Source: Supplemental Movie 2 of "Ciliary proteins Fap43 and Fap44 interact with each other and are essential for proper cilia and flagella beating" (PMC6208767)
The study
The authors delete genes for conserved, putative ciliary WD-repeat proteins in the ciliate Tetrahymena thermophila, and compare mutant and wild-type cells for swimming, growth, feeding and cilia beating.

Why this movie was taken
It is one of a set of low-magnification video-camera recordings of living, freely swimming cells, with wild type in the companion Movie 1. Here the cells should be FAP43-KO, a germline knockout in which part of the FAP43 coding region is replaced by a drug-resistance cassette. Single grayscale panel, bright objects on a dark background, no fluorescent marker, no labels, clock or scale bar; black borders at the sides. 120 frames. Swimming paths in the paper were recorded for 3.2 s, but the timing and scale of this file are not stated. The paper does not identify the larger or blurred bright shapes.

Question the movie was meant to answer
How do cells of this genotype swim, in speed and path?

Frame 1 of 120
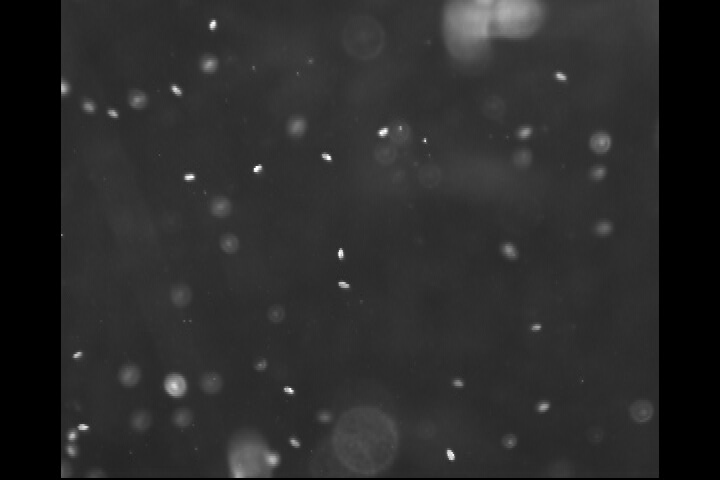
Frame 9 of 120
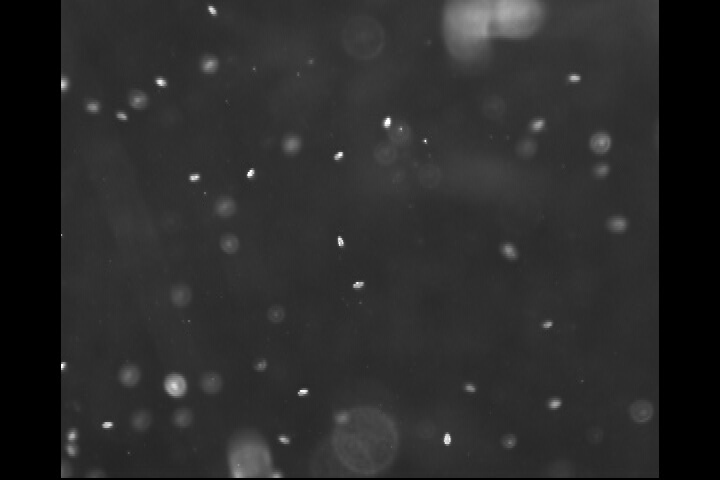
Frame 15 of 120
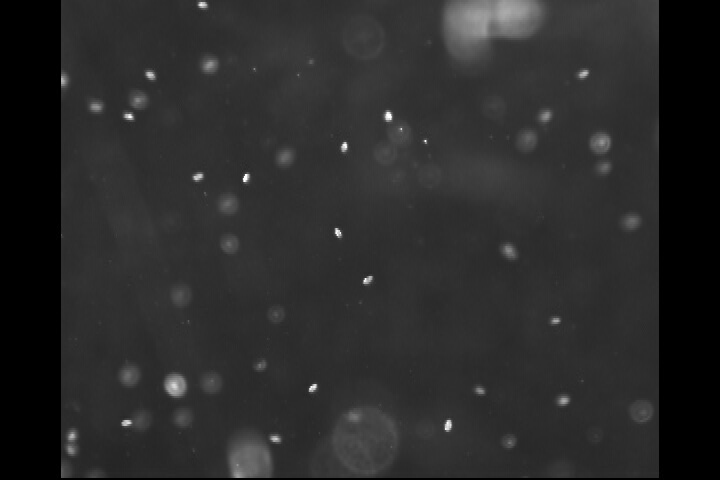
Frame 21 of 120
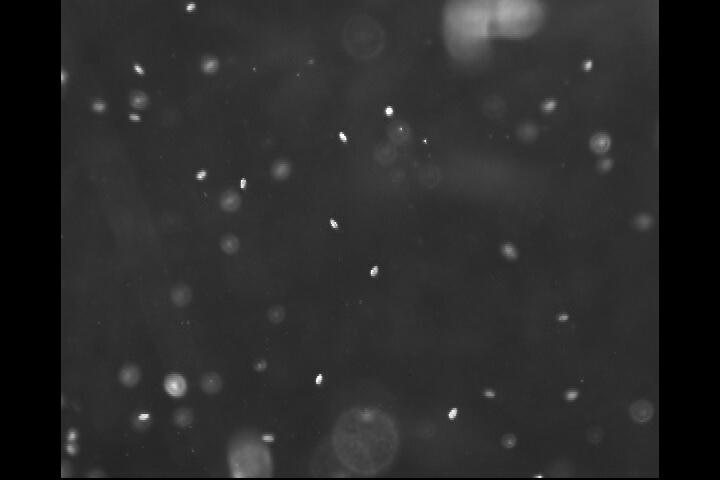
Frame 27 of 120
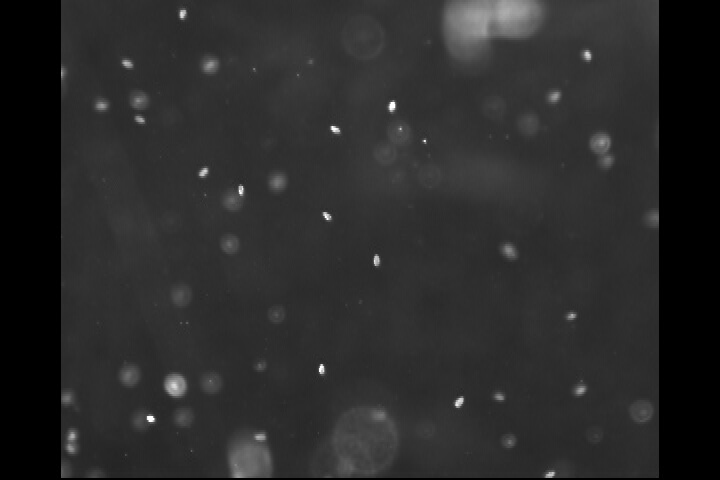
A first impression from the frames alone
Loops take longer than the side-to-side wobble, so circling is probably not the ordinary helix seen end-on. Seen: loops close in about 55-58 frames in the tight circlers and 90-107 in wider ones. Wavy tracks, as recorded in the summary, repeat about every three to five body lengths; at about one body length per six frames that is roughly 18-30 frames. Established: a helix has the same period from any viewing angle. Inference: unless the circlers roll two to five times more slowly than the wavy cells, their loops are a separate slow turn added to rolling. This sharpens the question the notes leave open between circle and wide helix. Depth motion adds uncertainty to the wobble period.

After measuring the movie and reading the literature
Five circling cells loop slower than others wobble
In a movie of slow-swimming Tetrahymena (probably a cilia mutant), five of 26 tracked moving cells make full turns in sharp focus, more slowly than the straighter cells usually wobble, so their circles are probably flat and not the normal corkscrew path seen end-on; the film cannot tell whether they are rolling or what makes them turn.

Tetrahymena normally swims along a narrow corkscrew, which looks like a wavy line in a flat film. In this movie, probably FAP43-KO, some cells draw circles. The first reader argued that the circles are too slow to be the corkscrew seen end-on and are a slow turn added to rolling.

The second part first, because its test gave no support. If circlers roll, their path should carry a faster rhythm. None of five does so significantly (pooled p=0.32), although cell 0 reached p=0.023 in another version. A wobble of 6 degrees or more would probably have been found, in simulations cleaner than real tracks; a smaller one could hide, and several wavy cells themselves wobble only 3-5 degrees. Rolling and sliding without rolling both stay open.

The first part holds better, for five cells. Five of 26 moving cells complete a turn, in 55-75 frames (two cells) or 85-110 (three). All five are slower than the longest of 12 fitted wobble periods (15-38 frames, median 23). Against this, that search stopped at 50 frames, and an earlier one fitted 54 and 59 frames to two of 14 wavy tracks. The wobble is significant only when cells are pooled (p=0.016).

Focus adds independent evidence. All five stay sharp and elongated throughout, and their loops are at least 3.5 times wider than the largest wobble. I put flat circling, not an end-on helix, at about 90%.

That a surface holds the cells is inferred, at about 60%. No interface is visible. Some sharp, aligned cells swim straight. Circlers are not slowed, although slowing is reported at the water-air interface, and walls are predicted to turn such cells away. Turning also fades in three of five loops.

Direction is suggestive only: 6 of 8 turning tracks here are counterclockwise, and 23 of 32 over the four movies that have any. Circling recurs clearly in MOESM23, where one loop drifts out of focus and may be a different thing. It is absent from 30 tracks of MOESM18, probably wild type, but those cells leave the view sooner. No genotype effect is claimed.

The paper measures distance and does not mention circling. The nearest paper opened describes the free helix and changed swimming after glass contact. What is left as new is small: the loop times of five cells and their separation from the usual wobble.

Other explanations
1. Ordinary helix seen end-on: about 5% for the five loops. Against: period, radius, steady focus, long axis in plane. Not excluded for MOESM23 track 3.
2. Cells rolling once per loop on a wide, nearly flat helix: about 5%. For: no significant second rhythm. Against: steady focus implies almost no pitch.
Among planar circling, how the cell rolls is open:
3. Slow turn plus continued rolling (first reader), about 40%. For: 18-30-frame residuals, with path and body axis agreeing in cells 0, 1, 16 (r 0.71-0.87); cell 0 p=0.023 in a check. Against: 0 of 5; detrending makes noise peak near 25-30 frames.
4. Sliding with rolling suppressed, about 35%. For: residuals only 1.7-2.8 degrees in cells 8 and 13 (wavy median near 8). Against: some wavy cells (6, 15, 18, 2) also show only 3-5 degrees, so small wobble does not mean no roll.
5. Undecided or intermittent, about 25%.
6. Pixel or interlace distortion: can add a half-loop ripple, cannot make a loop.
7. Avoiding reactions: possible for cornered clockwise track 21; not the smooth loops.

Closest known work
Nearest: PMC8531007 (opened by keyword), free T. thermophila helix, 129 um pitch robust to speed; straight or random swimming after hitting the cover glass. Same: probable identity of the wobble. Differs: no planar circles or mutants in the passages read.
PMC3794946 (opened by keyword): T. thermophila trapped and slowed at a water-air interface; cites circling bacteria near walls. Same: ciliate at an interface. Differs: no loop time or direction found; slowing not seen here.
PMC6284593 (opened by keyword): ciliates slide on solid surfaces. Differs: no loop timing found.
PMC5832702 (opened by keyword): wild-type T. thermophila turning between angled plates; cites circling E. coli.
PMC8622496 (opened by keyword): interface accumulation; no circles found.
PMC12399478, PMC9776847 (opened by keyword): Tetrahymena cilia mutants, speed and path; no circling in the passages read.
PMC3657412 (abstract only): small circles as a response to repellents. PMC4438609 (abstract only): bacteria circle near surfaces.
Left as new: loop times of five cells in one movie, compared with wobble.

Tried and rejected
Brightness and body-aspect rhythm as a roll marker: no consistent period; axis and intensity columns in a check were mis-indexed and are not used. Multitaper spectra per cell: no wavy cell reached p<0.05, so no power, though cell 0 did (p=0.023). Pooled Hann test with controls and injection used instead; it pre-limits periods to 12-50 frames, treats circlers with extra lab-frame terms, and compares 5 with 12 cells, so a significant and a non-significant group do not prove a difference. MOESM18 and MOESM21 straight tracks were positive (p=0.0004, 4e-7), many at the 12-frame edge. Handedness as a firm claim: dropped. Absolute time and scale: unknown, not calibrated. Not possible here: 3D tracking, a surface landmark for roll, interface height.

